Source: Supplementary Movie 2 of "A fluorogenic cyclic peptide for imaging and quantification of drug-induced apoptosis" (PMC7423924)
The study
The authors design small cyclic peptides carrying a dye that brightens on binding, and test one of them, Apo-15, as a stain for apoptotic cells in culture and in mice, often comparing it with the established stain Annexin V.

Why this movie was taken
It is the Annexin V channel of a live recording in which cells were stained with both probes; Supplementary Movie 1 is the Apo-15 channel. Human BL-2 cells (Burkitt lymphoma) were irradiated with UV (300 mJ per square cm) to induce apoptosis and kept for 3 h at 37 °C. Imaging on a spinning-disk microscope began immediately after the stain was added, without washing. Red is AF647-Annexin V (5 nM), which binds phosphatidylserine, a lipid normally kept on the inner side of the plasma membrane, when it is exposed on the cell surface. Unstained cells are not otherwise marked in this single-channel view. One image every 30 s; the printed clock (min:s) runs from 00:00 to 15:30. Scale bar 10 µm.

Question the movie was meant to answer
Which cells carry Annexin V signal after UV treatment, where on them is it, and does it change over time?

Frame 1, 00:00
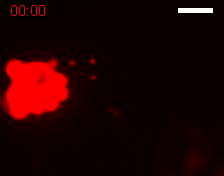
A living BL-2 lymphoma cell keeps phosphatidylserine on the inner leaflet of its plasma membrane, because flippases such as ATP11C pump it back inward. In apoptosis generally, UV-damaged DNA activates caspases through the mitochondria. The caspases then inactivate the flippases and switch on the scramblase Xkr8, so the lipid reaches the surface, where phagocytes read it as an "eat me" signal. Annexin V binds it there with calcium, and the recording asks which cells expose it, where, and whether that changes.

Three hours after UV, one cell, or a tight cluster of its fragments, is already far along: Annexin V labels it strongly in the first image, so exposure very probably preceded the stain. Its outline bulges into rounded lobes a few micrometres across, consistent with apoptotic blebbing, which in other cells is driven by caspase-activated ROCK1 and actomyosin contraction. The signal is saturated, so a surface coat cannot be told from dye that entered through a leaky membrane, and late apoptosis or secondary necrosis remains possible.

The small labelled particles nearby are probably shed vesicles or apoptotic fragments. A faint patch farther away may be a weakly exposing or out-of-focus cell. Cells that retain their lipid asymmetry would be invisible here, so the dark areas need not be empty.

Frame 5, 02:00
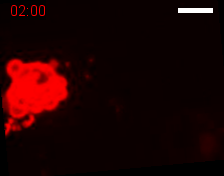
The dying cell holds its shape, and its lobes now look membrane-labelled: as saturation eases, the two largest protrusions resolve into Annexin V-bright rims around dimmer centres. This fits phosphatidylserine on the surface of swollen blebs, though the main body is still too bright to exclude labelled internal membranes reached through leaks. The gradual dimming probably reflects bleaching or a small focus change rather than lipid returning inward. The deepening dark pocket may be cytoplasm, nucleus or a gap between lobes.

Active blebs in other cells typically extend and retract within a minute or two. These lobes barely move, so contraction-driven blebbing has probably largely finished.

Between 01:30 and 02:00, a string of small fragments, some curved or ring-like, appears beside the lower lobe. They carry Annexin V on arrival, but that lobe stays intact, so they more likely drifted in already exposing the lipid than budded off here. Rapid local shedding between frames remains possible.

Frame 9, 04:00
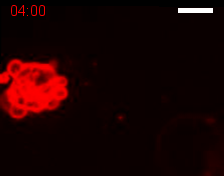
A second cell now shows a surface rim of phosphatidylserine, though far more weakly than the dying one. By 04:00 a thin, faint Annexin V rim encloses a dark interior well away from the blebbed cell, with a few brighter spots along or near it. The dark interior suggests a membrane still tight enough to exclude the probe. The rim sharpens to about half its previous width between 03:30 and 04:00, a blurred disc already lay there in the earlier images, and the companion Apo-15 image gains the same rim at the same moment. The cell therefore very probably came into focus with lipid already exposed, and this image does not time the start of scrambling.

The blebbed cell keeps its outline, and none of its lobes visibly detaches. More protrusions resolve into rims around dimmer centres as saturation eases, strengthening the case for lipid on packed bleb membranes, although membranes inside the body could still contribute.

The labelled fragments leave the lower lobe by 02:30; similar ones touch it at 03:00 and lie by the upper lobe from 03:30. Such jumps favour drifting apoptotic debris over local budding.

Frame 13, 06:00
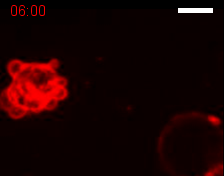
The second cell is accumulating Annexin V on its surface. Its rim roughly doubles from 04:30 to 06:00, net of background, while the outline stays smooth and round and the interior stays dark. The blebbed cell does not brighten over the same period, so a general rise in detection is unlikely. The rim keeps about the same width, so a sharpening focus is not the main cause here, although a focus shift probably brought the rim into view at 04:00. Its Apo-15 rim, stained at 100 nM, rises nearly in step in the companion recording. Slow binding of 5 nM Annexin V alone is therefore less likely than continuing exposure, by scramblases that flippases no longer oppose, although probe access could delay both stains.

Exposure looks uneven: a compact patch on the rim and a cluster farther along it brighten faster than the membrane between. These may be small blebs or folded membrane, or adhering apoptotic fragments.

The blebbed cell keeps its main lobes, and their rims remain distinct. A small knob on its upper edge sharpens, blurs and returns, which suggests wobble through the focal plane rather than a bleb cycle. The fragments beside its upper lobe are gone by 04:30, again fitting drifting debris.

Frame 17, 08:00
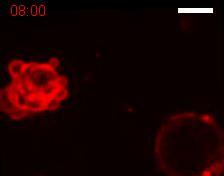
The second cell keeps gaining Annexin V on its surface. By 08:00 its rim is brighter and traceable around nearly all the visible outline, while the interior stays dark, so the membrane still appears largely to exclude the protein. The rim gains brightness without getting thinner and the blebbed cell again does not brighten, which favours more bound Annexin V over better focus. The Apo-15 rim keeps rising too, which points to continuing exposure more than to slow Annexin V binding.

The compact patch moves about 2 µm from 06:00 to 08:00, of which roughly 1 to 1.5 µm is along the rim and the rest is the cell's own shift. Most of this comes in one step between 06:30 and 07:00. An adhering fragment or a mobile membrane patch would fit better than a fixed bleb. In the lower cluster, a small ring with a dim centre resolves from 07:00, so at least part of it is a vesicle or bleb, either budded here or attached from outside.

The blebbed cell keeps most of its lobes, but its lower lobe loses definition beside a dim, blurred body. Tilting out of focus is likelier than retraction, since nothing visibly detaches. Easing saturation reveals a mesh of labelled folds, which could be overlapping surface blebs or internal membranes.

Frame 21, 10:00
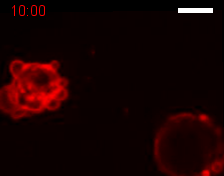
The second cell's surface phosphatidylserine signal is levelling off. Its Annexin V rim is only about 10% brighter at 10:00 than at 08:00, most of the gain coming by 08:30, unlike the earlier steep rise. The blebbed cell loses more than 10% of its signal over the same two minutes, so bleaching probably hides some continued binding, and this does not show that scrambling has stopped. The interior remains much darker than the rim, with no clear sign that Annexin V has entered. The companion recording does show the much smaller Apo-15 peptide inside this cell, as granular patches around a darker zone, so the membrane may already admit small molecules.

The compact patch on this rim slows but has not stopped, moving about 0.6 µm relative to the cell in two minutes, and the small ring in the lower cluster persists.

The blebbed cell retains its lobes. The lower lobe becomes ring-like again and another near it gains a clearer rim, supporting tilt through focus over retraction. The dim body alongside now looks rounded and its visible part has widened from about 7 to 8 µm; it could be a swelling bleb, an attached fragment or a neighbouring cell sliding into view. No lobe visibly separates, so fragmentation is stalled or very slow.

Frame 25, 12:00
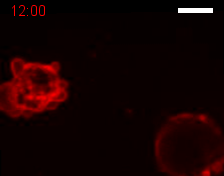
The second cell holds its plateau, but its interior no longer simply follows the rim. The Annexin V rim is slightly dimmer and broader at 12:00 than at 10:00, while a faint haze inside rises a little, from about 12% to 16% of the rim. Defocused membrane above and below could produce this. Slow entry through a weakening membrane is also possible, because Apo-15 signal inside this cell climbs over the same interval in the companion recording. Bleaching probably contributes to the rim's dimming. The compact patch creeps by less than about 0.5 µm and fades, and the small ring in the lower cluster blurs by 12:00. Neither visibly detaches, so focus or bleaching explains this more easily than shedding.

The blebbed cell keeps its main lobes. Its upper lobe alternates between round and elongated without growing or retracting, which suggests a soft, passively wobbling bleb rather than a contraction cycle. One lobe on the lower side changes from a clear ring to a dimmer, flatter outline. It may be tilting out of focus or partly deflating. A faint knob beside the lower edge probably came into focus, though a small new bleb is possible. The rounded body alongside shows more of itself again, about 8.5 µm across where the field cuts it, through swelling or by moving into view.

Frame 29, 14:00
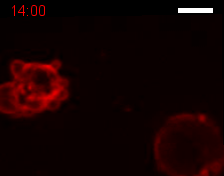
The blebbed cell still neither breaks up nor visibly extends new blebs. The lower-side lobe that had flattened recovers a clear ring by 13:00 and looks rounded at 14:00, so the earlier suggestion of partial deflation now looks unlikely; tilting through focus, or a soft bleb deforming passively, fits better. The upper knob again narrows and rounds up without net growth, and the faint knob at the lower edge does not enlarge, arguing against a growing bleb.

The rounded body alongside shows an Annexin V rim around a dimmer centre, already clear at 12:30, so it exposes phosphatidylserine on an enclosing membrane. At about 9 µm across where the field cuts it, it is larger than the resolved blebs, and may be a swollen bleb, a large apoptotic body or a neighbouring cell. Bright spots inside the main body come and go, and could be folds seen edge-on or internal membranes reached through leaks.

The second cell's rim dims and broadens while the faint haze inside does not fade, reaching nearly a fifth of the rim. Bleaching alone would dim both. Drift out of focus, which spreads membrane light inward, explains this simply, but slow entry of the probe cannot be excluded, so strict exclusion is no longer a safe reading.

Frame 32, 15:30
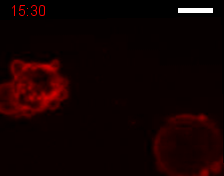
Neither cell moves to a visibly new stage of death in the last 90 s. The blebbed cell keeps all its main lobes, and its upper knob blurs at 15:00 and returns by 15:30, again without net growth. More Annexin V-bright spots resolve inside its body at 15:30, most likely because folds or packed blebs came into focus; fresh probe entry would be expected to brighten the dark pocket too, and it stays dark.

The second cell's interior remains much dimmer than its rim, so Annexin V has not flooded in as it would after gross rupture. The haze inside nevertheless amounts to about a fifth of the rim, against a tenth to an eighth at 08:00. Out-of-focus membrane or slight leakage would both fit. In the companion recording Apo-15 inside the cell now matches its rim, so the small peptide reaches sites that Annexin V largely does not.

Over the recording, then, two cells clearly carry surface phosphatidylserine: one strongly labelled and blebbed from the start, the other gaining signal over minutes and then levelling off. A rounded body beside the first also has a labelled rim. The second cell's steady rim width and the matching Apo-15 rise favour continuing exposure over focus or slow Annexin V binding, without proving it.

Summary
Living cells keep phosphatidylserine on the inner leaflet. In apoptosis generally, caspases activate the scramblase Xkr8 while flippases are inactivated [PMC12592367], and the exposed lipid then binds Annexin V and marks the cell for phagocytes. Here one BL-2 cell had very probably reached that state before staining: it is saturated and lobed at 00:00, when the unsaturated Apo-15 companion movie already shows its blebs as rims. As Annexin V dims, mainly through bleaching, the same rims resolve by 04:00 to 08:00. The main blebs persist to 15:30 without visible detachment, so contraction-driven blebbing had probably largely ended. A rounded body beside it, cut by the field edge, widens from about 6 to 9 µm and shows a clear labelled rim from about 12:30.

A second, smooth cell comes into focus with a faint rim at 04:00, brightens about sevenfold by 10:00, mostly before 08:30, and then dims slightly as its rim broadens. Its interior stays much darker than its rim, but the ratio rises from about 12% at 08:00 to 21% at 15:30, so Annexin V is largely, not strictly, excluded. Small labelled fragments, probably apoptotic debris, drift through the field.

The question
The movie answers this partly. Two cells clearly carry Annexin V, and the body beside the first may be a third. In the blebbed cell it marks bleb membranes and a mesh of folds within the body (04:00 to 15:30); saturation hides this at 00:00, and labelled internal membranes remain possible. In the second cell it follows the outline, with brighter attached patches (04:00 to 15:30). The signal does change over time: the first cell dims, while the second rises, then plateaus. A focus shift probably explains the rim's first appearance, but not the later rise, during which the rim keeps its width. Apo-15 at 100 nM rises nearly in step, favouring new exposure over slow binding of 5 nM Annexin V; probe access could still contribute. With no general cell marker, the movie cannot show what fraction of cells is stained, or prove that these cells are apoptotic.

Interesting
The second cell is about 18 µm across, round and smooth, and Apo-15 fills its interior over 10 min while Annexin V mostly stays at the rim. Its membrane may admit a small peptide but hinder a protein, as on the way to the lytic secondary necrosis that follows uncleared apoptosis in other cells [PMC5216131]. Uptake by another route, or a large cell that never swelled, is possible. Confidence is high for the difference between probes, low for the cause. Volume tracking with impermeant dyes of graded size and a caspase-3/7 reporter would test it.

Its compact bright patch, which moved roughly 1 to 1.5 µm along the rim by 08:00 and then slowed, may be an apoptotic fragment captured from another cell. Some Annexin V signal would then be acquired rather than self-exposed. Confidence is moderate for the movement, low for the origin. Mixing differently labelled donor and recipient cells would test it.

The blebs persist for 15 min without visible separation, while the body beside them enlarges. The cortex may have stopped contracting, or disassembly may require shear or further cytoskeletal breakdown; the body may be a swelling bleb or a neighbour moving into view. Confidence is high for persistence, low for mechanism. Actin and myosin reporters, ROCK inhibition and gentle flow, with z-stacks and a wider field, would help.

